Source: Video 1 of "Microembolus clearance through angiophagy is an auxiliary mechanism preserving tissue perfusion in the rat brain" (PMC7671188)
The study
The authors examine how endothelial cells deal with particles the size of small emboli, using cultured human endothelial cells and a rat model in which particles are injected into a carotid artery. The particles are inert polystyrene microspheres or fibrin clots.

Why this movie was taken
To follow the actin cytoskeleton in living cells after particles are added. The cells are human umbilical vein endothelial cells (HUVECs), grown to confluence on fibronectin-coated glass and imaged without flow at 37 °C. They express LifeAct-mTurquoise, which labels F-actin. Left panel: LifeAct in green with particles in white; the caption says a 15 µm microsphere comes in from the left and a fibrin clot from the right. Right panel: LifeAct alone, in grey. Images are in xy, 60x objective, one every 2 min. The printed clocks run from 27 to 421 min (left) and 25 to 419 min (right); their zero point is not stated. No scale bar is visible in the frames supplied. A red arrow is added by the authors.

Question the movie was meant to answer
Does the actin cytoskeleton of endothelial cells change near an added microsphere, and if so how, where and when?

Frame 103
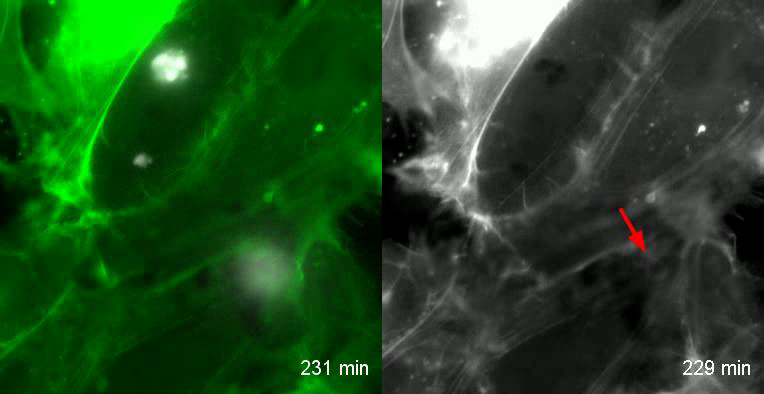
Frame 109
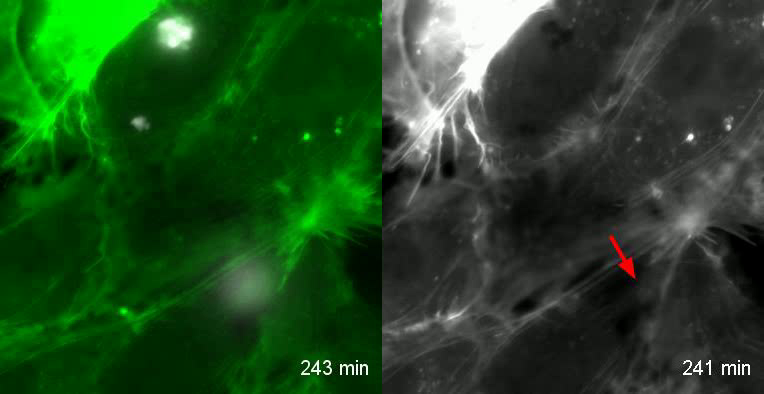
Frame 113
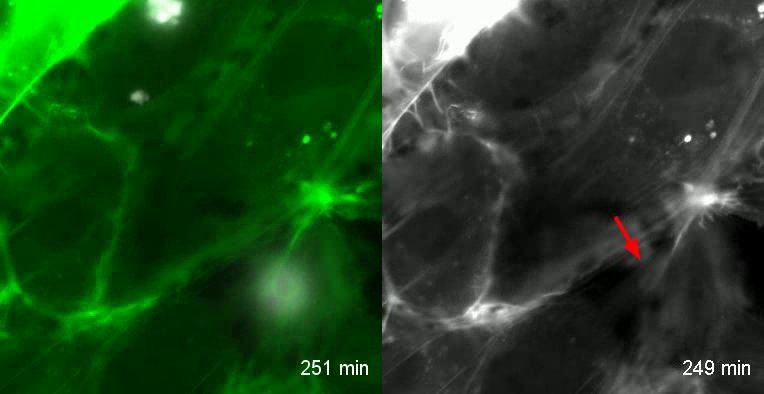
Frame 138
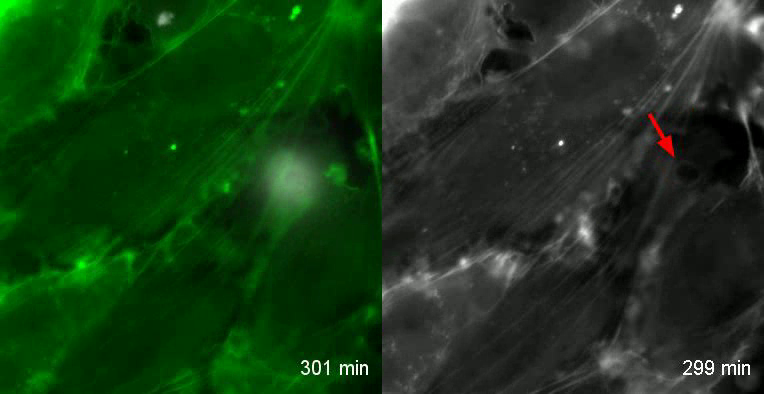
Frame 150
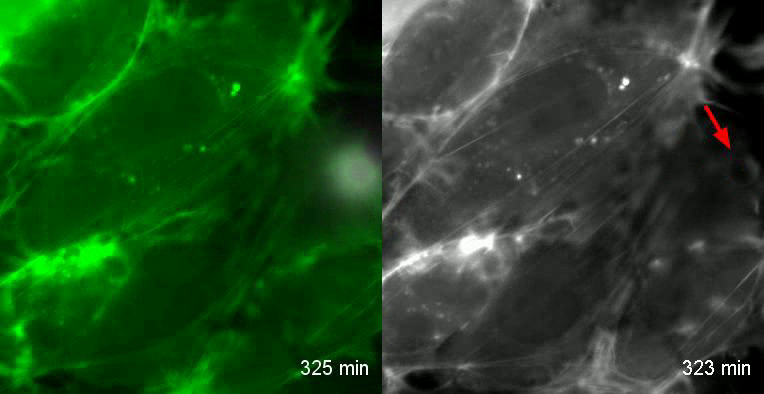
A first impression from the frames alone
A LifeAct-poor spot with a thin actin rim keeps returning under the microsphere and stays centred after jumps. Seen in frames: a dark spot, at times with a rim about half as wide as the sphere's blurred image, lies under the sphere near 221-227, 251-267, 293-307, 315-333 and 349-351 min (right clock) and is indistinct in between. In the merged panel the sphere shows a less green central disc at 263, 319 and 325 min. Inference: re-centring after a long move (285-293 min) and during a fast one (313-321 min) argues against a chance hole. The sphere either carries a dent or cup, or the cell rebuilds one within a few minutes at each contact. The fading is not explained by the background and could be real actin turnover or a change in the height of the contact relative to the focal plane.

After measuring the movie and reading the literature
Dark actin spot travels under a restless bead
Under one 15 µm bead on blood-vessel-lining cells, a small disc poor in actin label moved with the bead in 9 of 9 scored moves, with the landing spot darkening and the vacated spot brightening within 2 minutes, and it also filled in five times without an unusual bead move.

Limits first. This is one sphere in one plane, with no membrane marker and no second live sphere movie, so mechanism and generality are untested.

An endothelial cell engulfing an embolus-sized bead should rebuild its cortex beneath it. The first reader saw a dark, thinly rimmed disc there that came and went. It is real. After pairing the panels by clock, sphere-centred crops show it in five episodes between 223 and 351 min. One search rule finds all-round dark discs in 19 of 68 sphere frames and 28 of 1275 random positions; earlier hits are mostly gaps, and later frames have none.

The strongest result is co-movement. Over 14 consecutive dark pairs, disc and sphere displacement correlate at 0.98. In 9 of 9 moves of about 10 px or more the landing site darkened and the vacated site brightened within 2 min. A strict rule is met by 5 of 9; among moves of at least 15 px by 2 of 5, against 1 of 1000 random sites. The pairs were chosen for darkness, which favours this result.

The disc also fills while the bead takes only ordinary steps. In five chosen losses the centre more than doubled while the annulus changed little. Surrounding sharpness did not differ, and a clot imprint nearby stayed dark through one episode, which argues against focus drift. A fixed optical shadow would not come and go.

Two attractive ideas did not hold up well. Resetting by large jumps fits five hand-picked onsets, but only 5 of 10 by plain threshold, and 5 of 10 large eligible steps produced nothing (p 0.04-0.13). A lower sphere in dark frames is seen in pooled data, but width fell in only 3 of 5 onsets and rose in 2 of 5 losses.

The simplest inference is a shallow dent that excludes cytoplasm, with filling by sphere lift or new actin. A hole to the glass is less likely: disc centres exceed nearby gaps in 14 of 14 frames, although haze could do that.

The authors mark this structure as the F-actin cup, speak of tunnel formation, and report a persistent imprint for clots; I found no mention of the disc's loss and return. Fixed cells show a sphere at the base of the actin layer and, elsewhere, an actin floor. Cytoskeletal voids at beads and phagosome flashes are known elsewhere. What remains is a dynamic detail of a reported structure.

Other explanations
1. Optical shadow. For: concentric. Against: inverted objective, cell between lens and sphere (inference); absent in most frames under the same sphere. 5%.
2. Focus change as sole cause. For: small pooled change in sphere profile. Against: surrounding sharpness unchanged; clot imprint in the same field stayed dark (0.64-0.79 at 221-243 min) through one on/off episode (one episode only). 5%.
3. Chance hole or thin patch. Against: 19/68 vs 28/1275; moves with sphere. 2%.
4. Jump link is only a move from thick actin onto thin lamella. For: annulus fell clearly in 2 of the 5 hand-picked onsets (49 to 28, 28 to 21). Against: rose in one, little change in two. 35% for part of the link.
5. Portable cup or dent fixed to the sphere. For: disc follows sphere, 0.98. Against: five losses with ordinary steps. 20%.
6. Transcellular hole to the glass. For: the paper's Discussion speaks of 'tunnel formation' and transcellular uptake. Against: in 14/14 dark frames the disc centre (5-13 grey levels) is brighter than the darkest nearby gap (0-3); haze from surrounding cell could explain that. 10%.
7. Actin flash on an enclosed sphere for the filling phase. For: bright disc at 239 min. Against: enclosure at that time is not shown; flashes rare on beads in PMC2920849. 10%.

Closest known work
Nearest: PMC7671188 itself (opened, most of the relevant text): reports the cup at this site and a lasting clot imprint. Left as new: the disc's intermittence and its travel with the sphere, clearing and refilling within 2 min.
PMC7835802 (opened in part): fixed 3T3 fibroblasts, 2 µm beads; cytoskeletal 'void' and envelopment; no time course of single beads in the part read.
PMC4859537 (passages): HUVEC internalise 2 µm beads with formins; no live bead-centred clearing in them.
PMC2920849 (passages): repeated actin flashes on Cryptococcus phagosomes; cites flashes on latex-bead phagosomes but finds them extremely rare on beads; actin gain, macrophages.
PMC5490010, PMC8185649 (passages): toxin- or drug-induced endothelial tunnels with actin rims that close; no particle.
PMC10064830 (passages): spheres in rat brain; cellular mechanism not studied.
PMC12111861, PMC9560619: abstract openings only; actin waves and podosome rosettes in frustrated phagocytosis.

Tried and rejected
Frame-by-frame panel pairing (one frame apart). Strict centring missed off-centre discs (11 of the frames from L98). Disc vs whole-frame sharpness: none. Sphere brightness: no rank correlation. Sphere lowering at onsets: not consistent event by event. Two-state claim: histogram broad. Reset by jumps: kept only as weak. Step size vs contrast change: weak, rho -0.33, p 0.03. Early dark hits: mostly gaps. Disc widening during contact: no trend. Clear hole to glass: centre always brighter than gaps. Video 2 tracking valid only to about frame 165.

